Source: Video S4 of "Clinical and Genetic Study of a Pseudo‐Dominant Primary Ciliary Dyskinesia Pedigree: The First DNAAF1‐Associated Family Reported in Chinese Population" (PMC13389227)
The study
The authors examine a Chinese family with primary ciliary dyskinesia, an inherited disorder of motile cilia, using exome and Sanger sequencing, chest and abdominal imaging, nasal nitric oxide, electron microscopy and high-speed video of nasal cilia.

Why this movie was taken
It is one of five high-speed videos of nasal cilia from family members, including patients and an unaffected relative. This one is from individual II:3, a 38-year-old man, the proband's brother, homozygous for the DNAAF1 variant c.1930A>T (p.Arg644Ter). DNAAF1 is a cytoplasmic protein needed to preassemble the dynein arms that drive ciliary beating. The movie is a single greyscale view with no fluorescent marker, and no treatment is described. The frames carry no labels, clock or scale bar; frame rate, playback speed and magnification are not stated. The match to II:3 rests on the caption given for this file; nothing in the frames confirms it.

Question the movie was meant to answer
What are the position and movement, if any, of the nasal cilia in this individual?

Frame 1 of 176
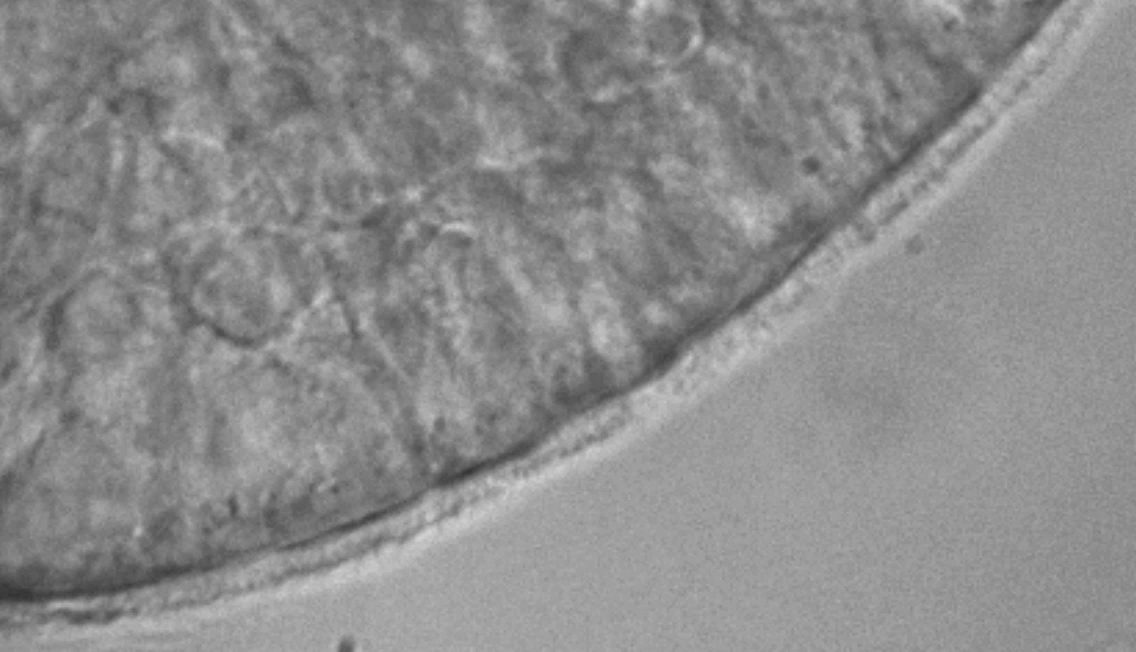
This is the edge of a piece of nasal epithelium. Columnar cells stand side by side with their long axes pointing toward a smooth, curved apical surface, and rounded cells or vacuoles lie deeper in the tissue. The dark line along the edge is probably the apical cell border, where basal bodies anchor the cilia. Outside it, a thin, pale, fairly continuous fringe faces the fluid, most likely the ciliary layer; individual shafts are not resolved, so some adhering mucus or surface coat could contribute.

In healthy airway, each multiciliated cell carries a couple of hundred cilia. Outer and inner dynein arms slide the axonemal doublets past each other, bending the cilia in coordinated strokes, roughly ten per second, that carry mucus away. DNAAF1 helps fold and assemble these motors in the cytoplasm before they enter the cilium. Losing it in other patients leaves cilia present but without dynein arms, and usually immotile. The homozygous p.Arg644Ter variant raises that possibility here.

The movie therefore tests whether the fringe bends or drives flow. At this moment, the cells appear to keep their columnar order and a ciliary layer, but a single frame cannot separate stillness from beating. Small particles in the nearby fluid may help report flow.

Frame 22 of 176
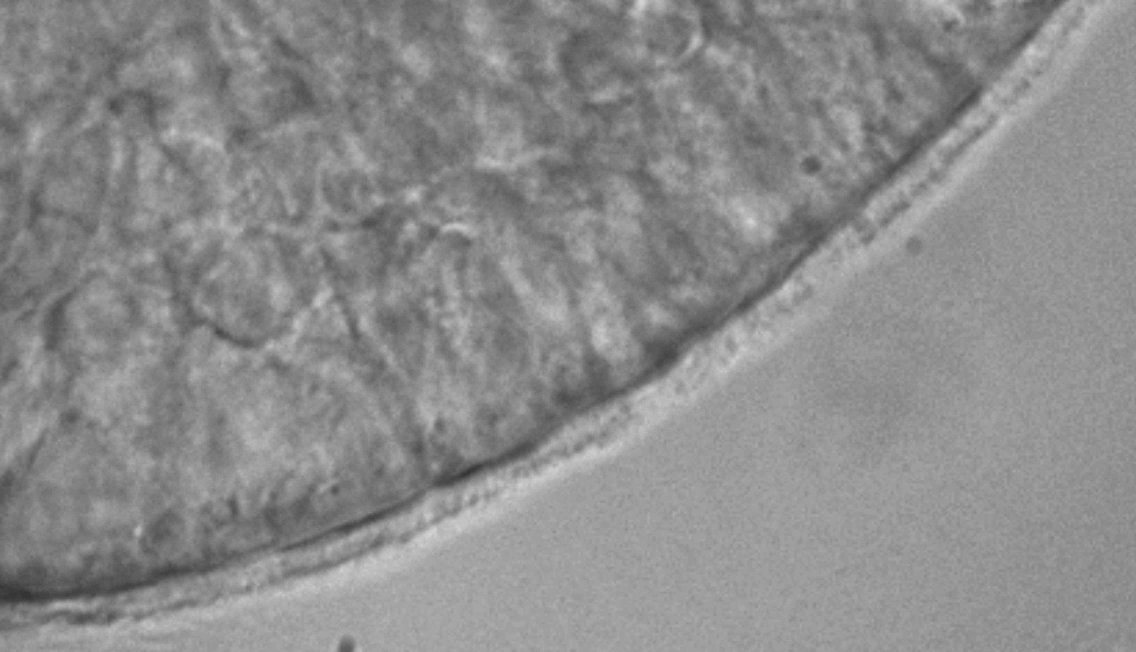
Most of the ciliary layer is at rest, but two patches of cilia keep up a small, regular beat. In the patch beside a dark clump in the fringe (perhaps mucus or matted cilia), the grains sway to and fro and return about every 13 frames. In a second patch, midway along the visible edge, they rock faster, about every 8 or 9 frames. The apical border and the cells beneath stay steady, so the axonemes are probably bending by themselves.

The excursion is small, roughly a tenth or a little more of the depth of the fringe, with no sweeping power stroke. The particle just outside the fringe hardly moves, giving no sign of transport, although it could be stuck.

Rhythmic beating needs dynein and ATP, so the cells in these patches are alive and some motors still work. A largely still layer with weak residual beating fits impaired but incomplete DNAAF1-dependent assembly, though the movie does not show the arms themselves. The frame rate is unstated, so the beat cannot be given in strokes per second.

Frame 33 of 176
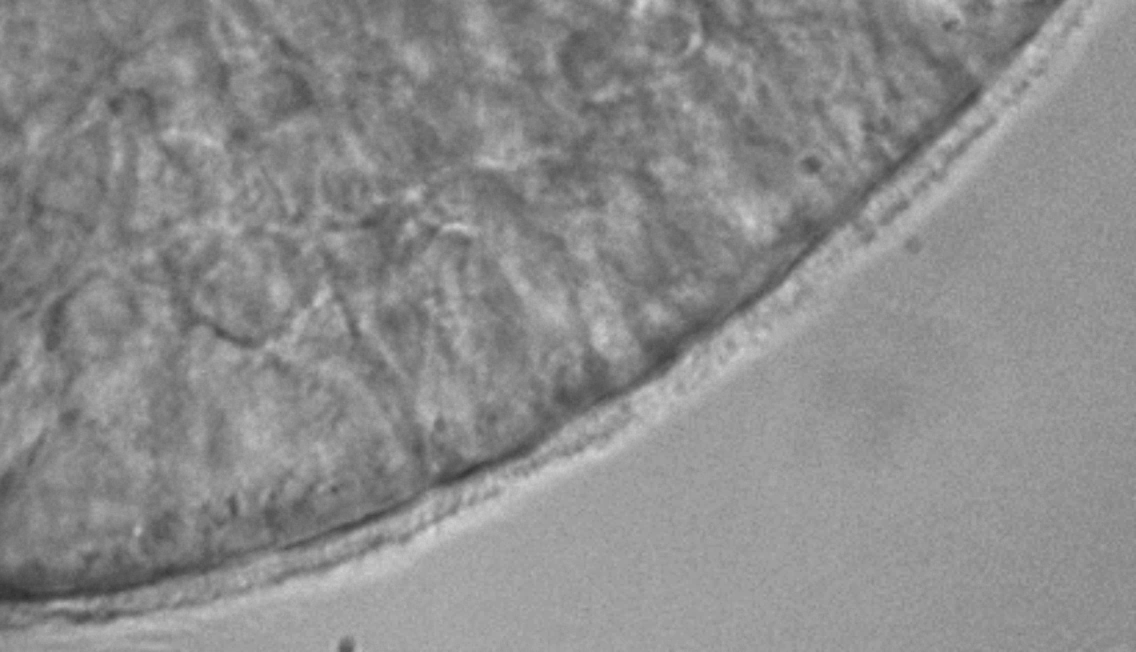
The patch of cilia beside the dark clump makes the return half of its stroke. Its grains, which had reached their outermost position early in the interval, lean back toward the cell surface and away from the clump, drawing out into a continuous dark line by the end. The mid-edge patch meanwhile completes more than one quicker to-and-fro. Along the half of the edge farther from the clump, the grains keep their places over the same cells, with no beat above the noise.

The movement is concentrated in the outer part of the fringe while the apical border stays fixed, as expected of shafts anchored at their basal bodies and swinging at their ends. A focus change or shift of the fragment would have altered the cells and the whole fringe together, which it did not.

The shallow amplitude suggests that too few motors pull to bend the axoneme fully, probably because DNAAF1-dependent assembly has largely failed. The particle beside the fringe stays put, so this beating moves no visible fluid.

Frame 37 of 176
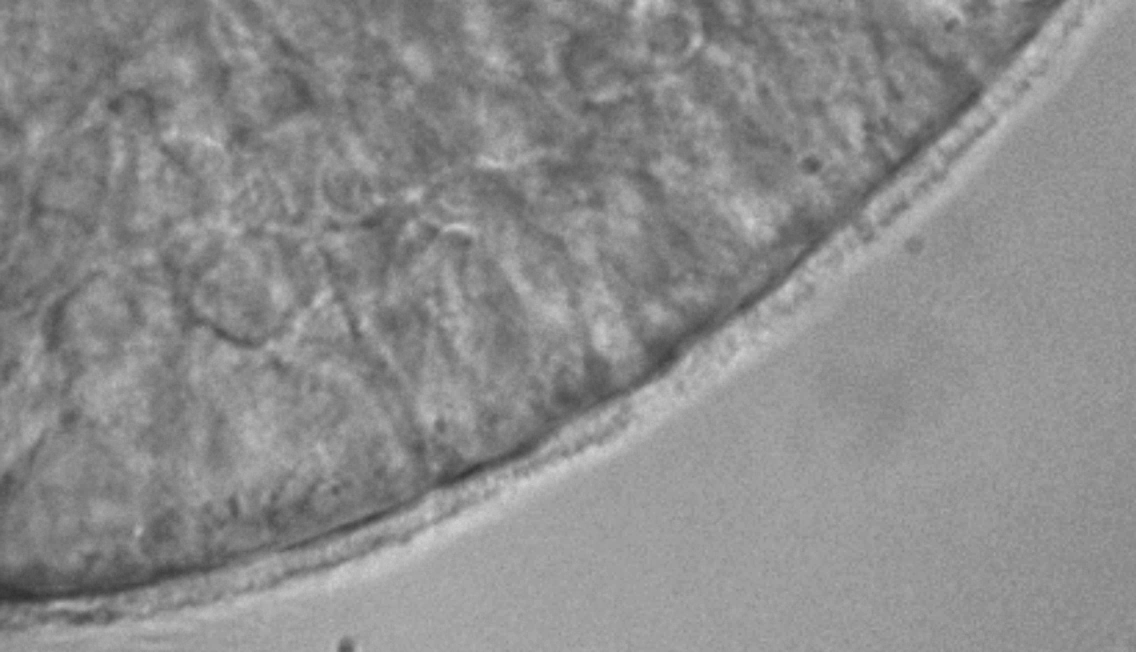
Five successive frames catch the ciliary patch beside the dark clump swinging outward. At the start its grains form an unbroken dark line running on from the clump; frame by frame the line breaks up, a brighter gap opens, and the tips shift away from the cell surface and toward the clump. The mid-edge patch also changes position over the same frames. The grains over the half of the edge farther from the clump do not.

Because the change progresses smoothly from frame to frame, it is a stroke in progress rather than flicker. The texture at the base of the layer shifts slightly the opposite way, so the shafts probably bend rather than tilt rigidly, but single cilia are too poorly resolved to be sure.

Bending means that some dynein is sliding the doublets in these cells. The particle beyond the fringe keeps its place, so there is still no sign of transport.

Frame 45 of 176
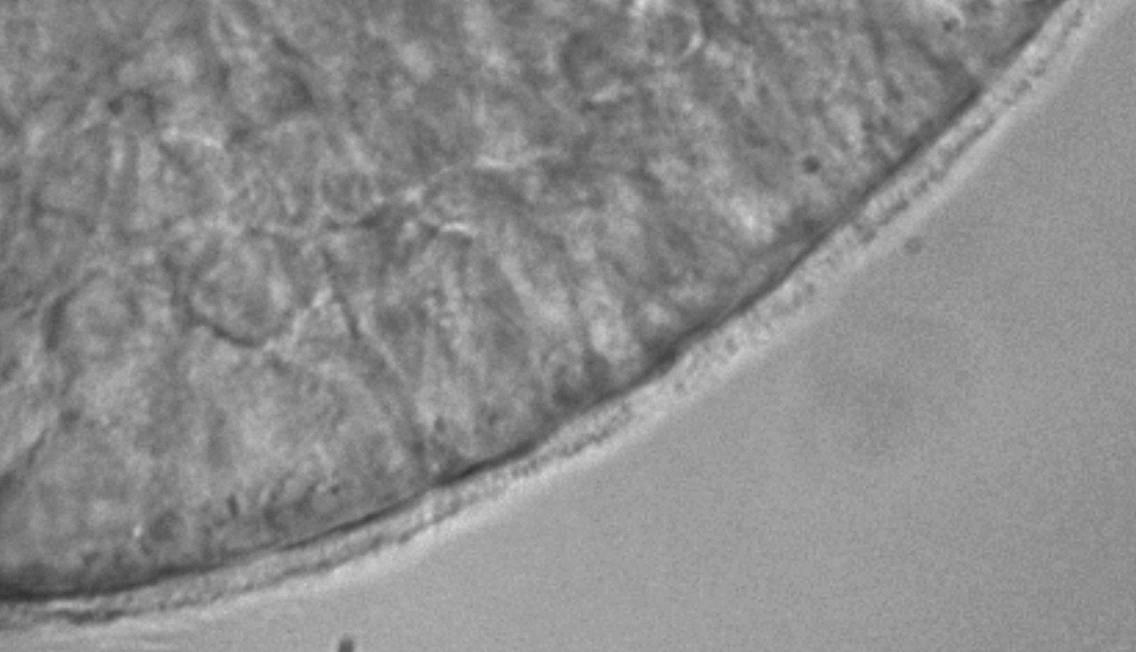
The cilia beside the dark clump swing back, leaning toward the cell surface and away from the clump until their grains again draw out into a dark line at the end. The mid-edge patch reverses within the interval, falling and rising again at its own faster pace. The half of the edge farther from the clump stays still.

The layer is therefore a patchwork: a few groups of cilia beat weakly among neighbours in which no beat can be detected. Local scraping damage could leave such a patchwork. Uneven assembly of a few working dynein arms from cell to cell could do the same, and seems the more probable cause given the genotype, because even the moving patches beat with small amplitude.

Actively beating cilia often rock or turn a loose epithelial fragment, yet the cell borders keep their positions. Beating this weak and this local probably produces too little force to move it, though the fragment may also be pinned.

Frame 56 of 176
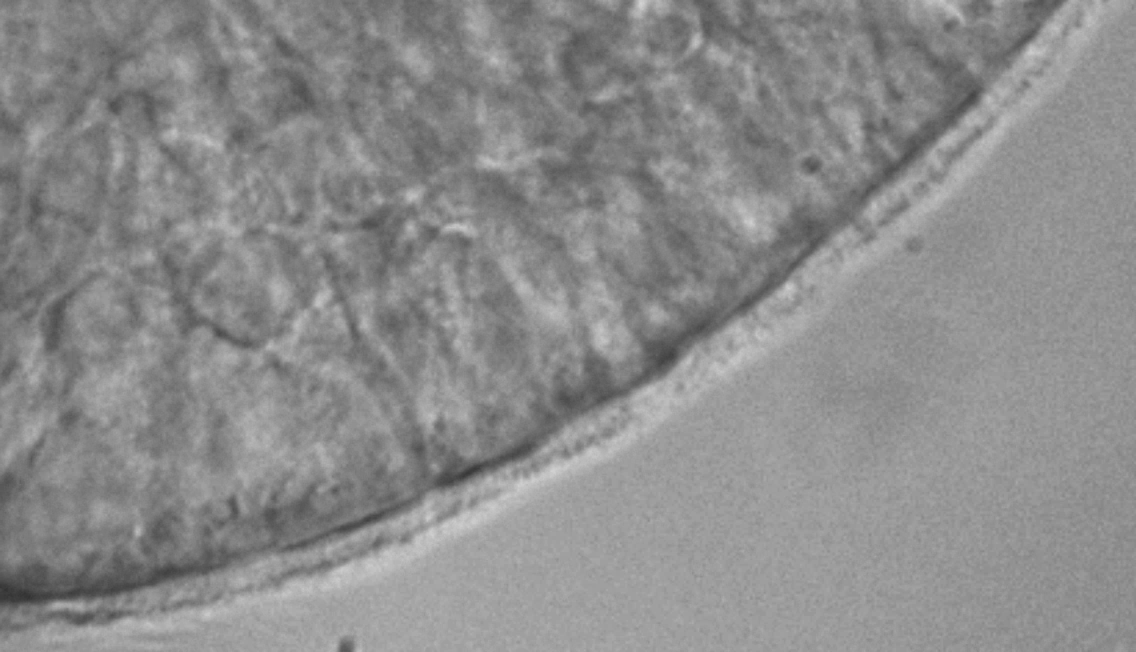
The ciliary patch beside the dark clump makes most of another cycle: its tips swing outward over about six frames, then come most of the way back. The mid-edge patch completes slightly more than one of its shorter cycles. Elsewhere along the edge beyond these patches, the granular line keeps its place above the same cells, and the small particle is not carried along.

Two different states could explain still cilia. Axonemes without dynein arms cannot generate sliding, while axonemes in cells that have run out of ATP can lock in rigor because their dyneins stay attached. Patches that still beat argue against ATP loss throughout the fragment, since stroke after stroke needs fresh ATP; individual still cells could nevertheless be damaged.

The two patches keep different rhythms, so they are not being shaken by one vibration or pushed by one current. Each probably runs on its own residual motors. DNAAF1 loss remains the probable reason for the weakness because of the genotype.

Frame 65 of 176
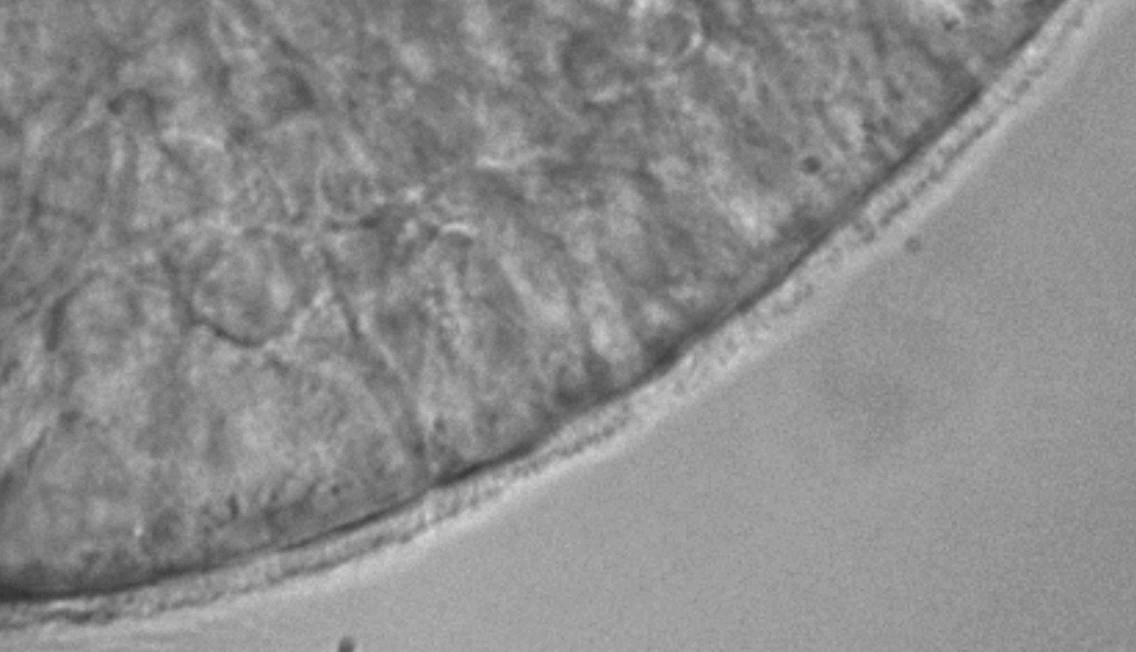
The cilia beside the dark clump finish their return and swing outward again, while the mid-edge patch makes one complete quicker cycle. The remaining fringe, on the half of the edge farther from the clump, shows no beat, and the particle beside it is not carried along.

The weak beat bears on how much DNAAF1 function might remain. The protein is 725 residues long [PMC13138933], so a stop at 644 falls late and would spare the N-terminal leucine-rich repeats if a shortened protein were made. Retained assembly activity could then fit a few motors into some cilia, giving the shallow movement seen here. Alternatively, no functional DNAAF1 is left and a small amount of dynein assembles without it: in another assembly-related defect, loss of CFAP300 with both arms missing, one patient's cultured cells still showed minimal residual movement [PMC12347484]. The movie cannot separate these possibilities, nor show whether the mRNA is degraded or the protein unstable.

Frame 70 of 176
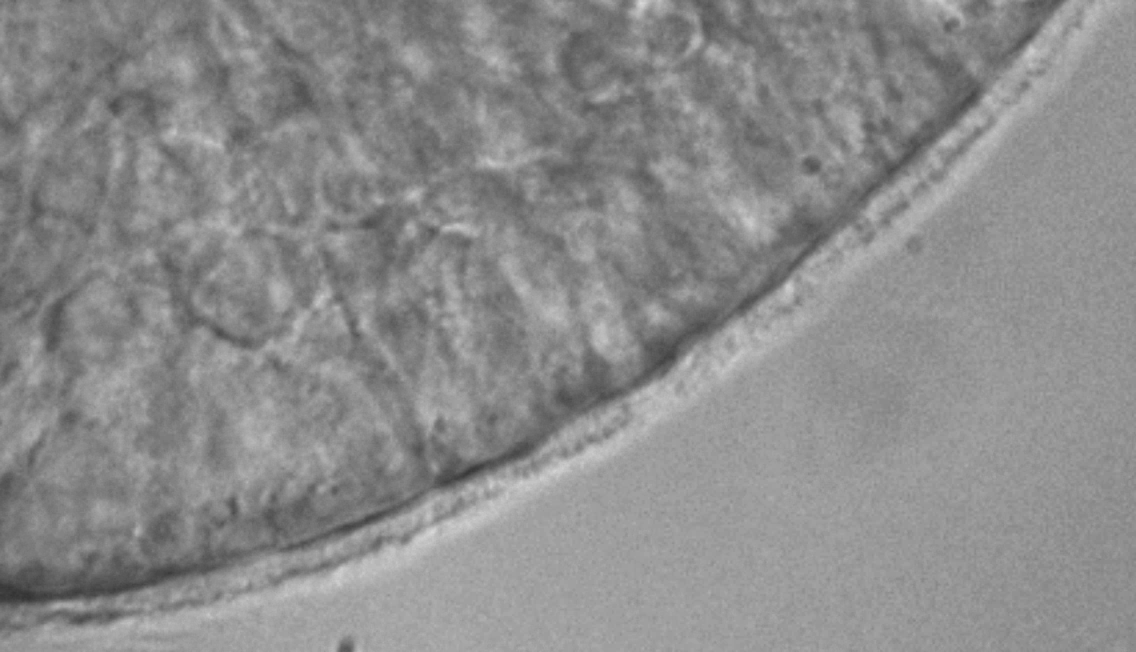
The cilia beside the dark clump lean slowly back toward the cell surface, part of a return stroke, while the mid-edge patch goes from one extreme of its stroke to the other. The grains over the half of the edge farther from the clump stay in place. The fluid shows no transport: the small particle beside the fringe keeps its place, and the faint, out-of-focus shadow farther out does not drift. That shadow adds little, because it may lie on the glass or in the optics.

In a working airway, neighbouring cilia entrain one another through the fluid they move, and their combined strokes push mucus along. Here the two moving patches keep separate rhythms, as they would if each stirs too little fluid to entrain the other across the still cells between them. Residual beating of this kind is therefore unlikely to clear mucus, and if the same state exists in the bronchi, clearance would depend largely on cough and airflow.

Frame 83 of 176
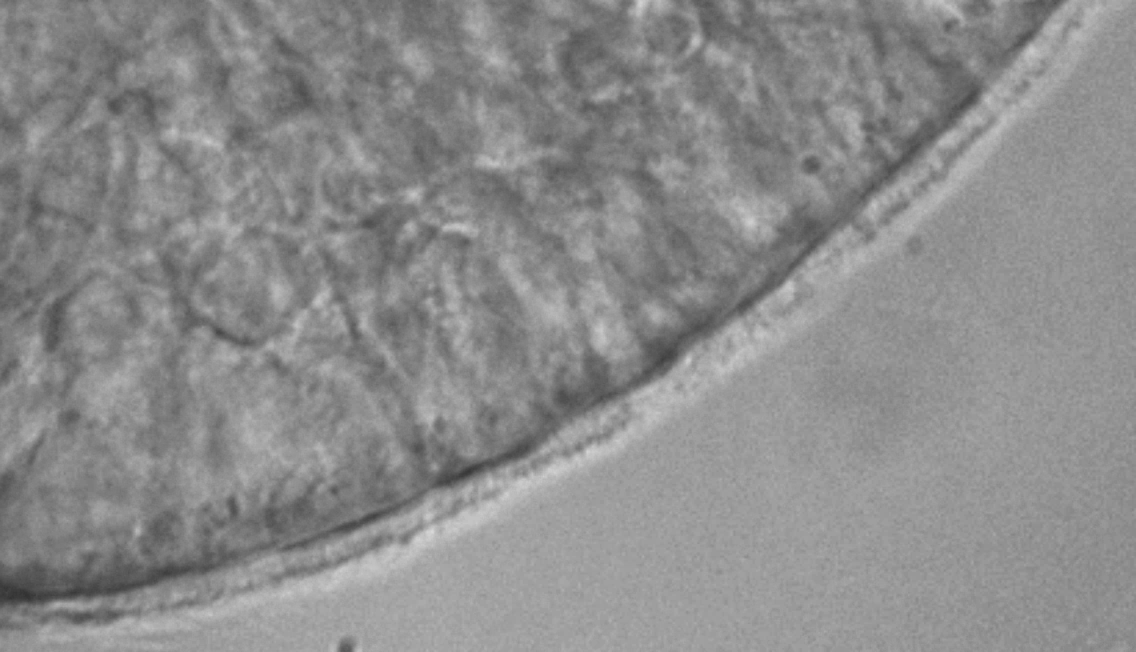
The cilia beside the dark clump complete almost exactly one cycle: they finish leaning in, swing outward and start back, so they end close to where they began. Comparing only the first and last moments would hide that stroke. The mid-edge patch makes about one and a half cycles in the same time. The small particle outside is not carried away.

If this fringe is cilia, its continuity over the columnar cells argues against a severe failure to make cilia. In other patients, CCNO and MCIDAS defects leave only one or two cilia on some cells; the residual cilia can beat normally in CCNO defects but are immotile in MCIDAS defects [PMC4715136]. Here the layer is present and its few active patches beat weakly, which fits cilia that were built and docked but poorly powered. Basal body docking and intraflagellar transport can build an axoneme without dynein arms, so DNAAF1 loss would probably leave such a layer. Single shafts are unresolved, so ciliary number and length cannot be judged.

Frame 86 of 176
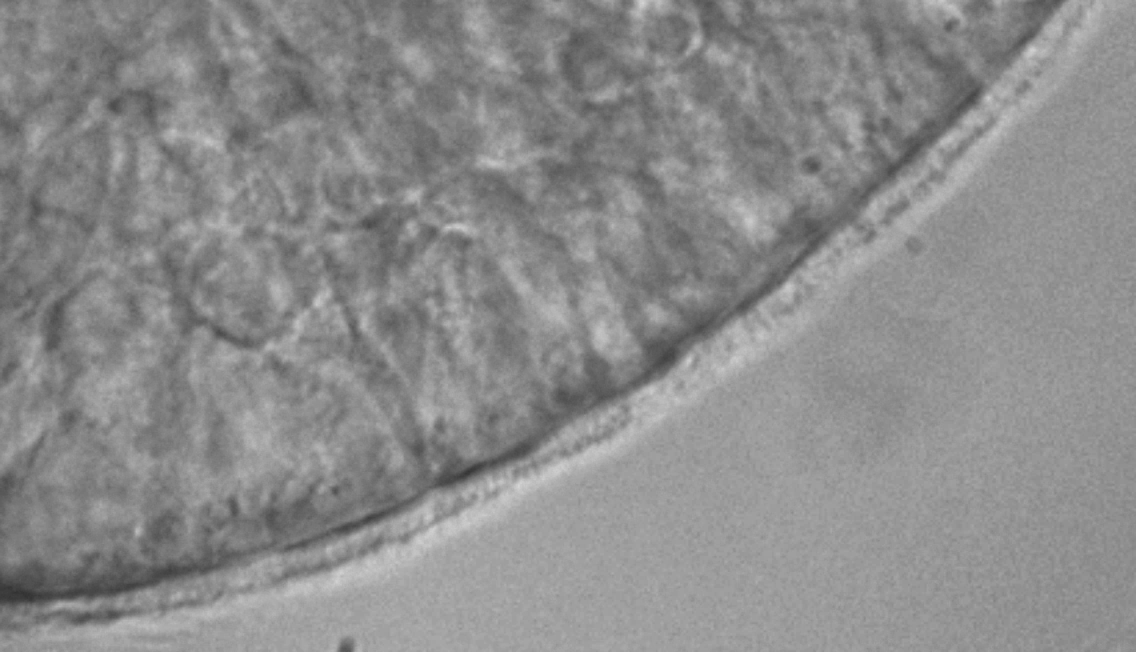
The cilia beside the dark clump lean farther in toward the cell surface and near the end of their return stroke, and the mid-edge patch reaches one extreme of its own. Over so few frames the movement is small, but it continues each patch's rhythm. Grains over the half of the edge farther from the clump do not follow.

The kind of movement is informative. In other patients, central-pair or radial-spoke defects often leave cilia rotating or beating stiffly, and DNAH11 defects can leave a fast, shallow flicker across the layer. Here the beat is shallow but regular and confined to patches, with no beat detectable in much of the layer. Combined loss of outer and inner arms, known from DNAAF-type assembly failures such as DNAAF1 loss, usually abolishes or nearly abolishes beating, so it is probably the better genetic fit, with some motors left in some cells. This view from the side cannot exclude rotation, and the pattern alone does not identify the gene.

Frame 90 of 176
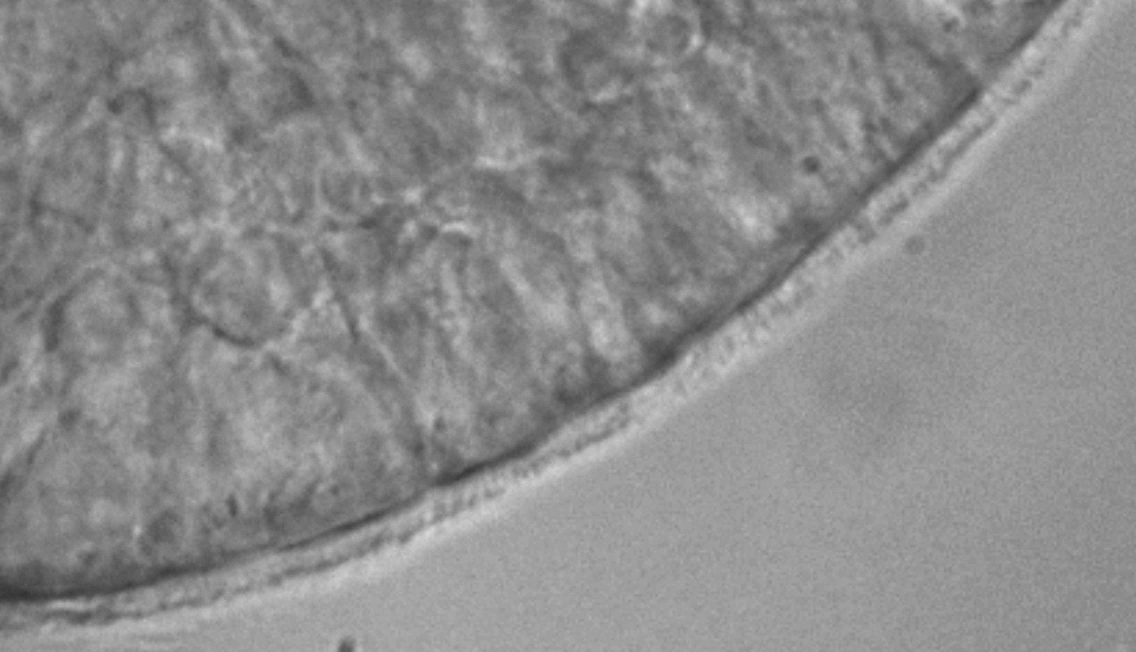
The cilia beside the dark clump swing outward: the dark line of their grains breaks up as the tips move away from the cell surface and toward the clump. The mid-edge patch goes from one extreme of its stroke to the other over the same frames. The grains over the half of the edge farther from the clump keep their pattern, and the particle beside the fringe is not carried away.

The movement helps to say what the grains are. In the two patches they travel to and fro and return to the same places, so there they are most likely ciliary tips or bundled shafts, or mucus carried on them. Where the grains hold still, they could be unpowered shafts or a surface coat with no moving cilia beneath; thick mucus could also restrain a weak beat.

Weak, patchy motor activity from failed dynein preassembly remains the probable cause, on the strength of the genotype.

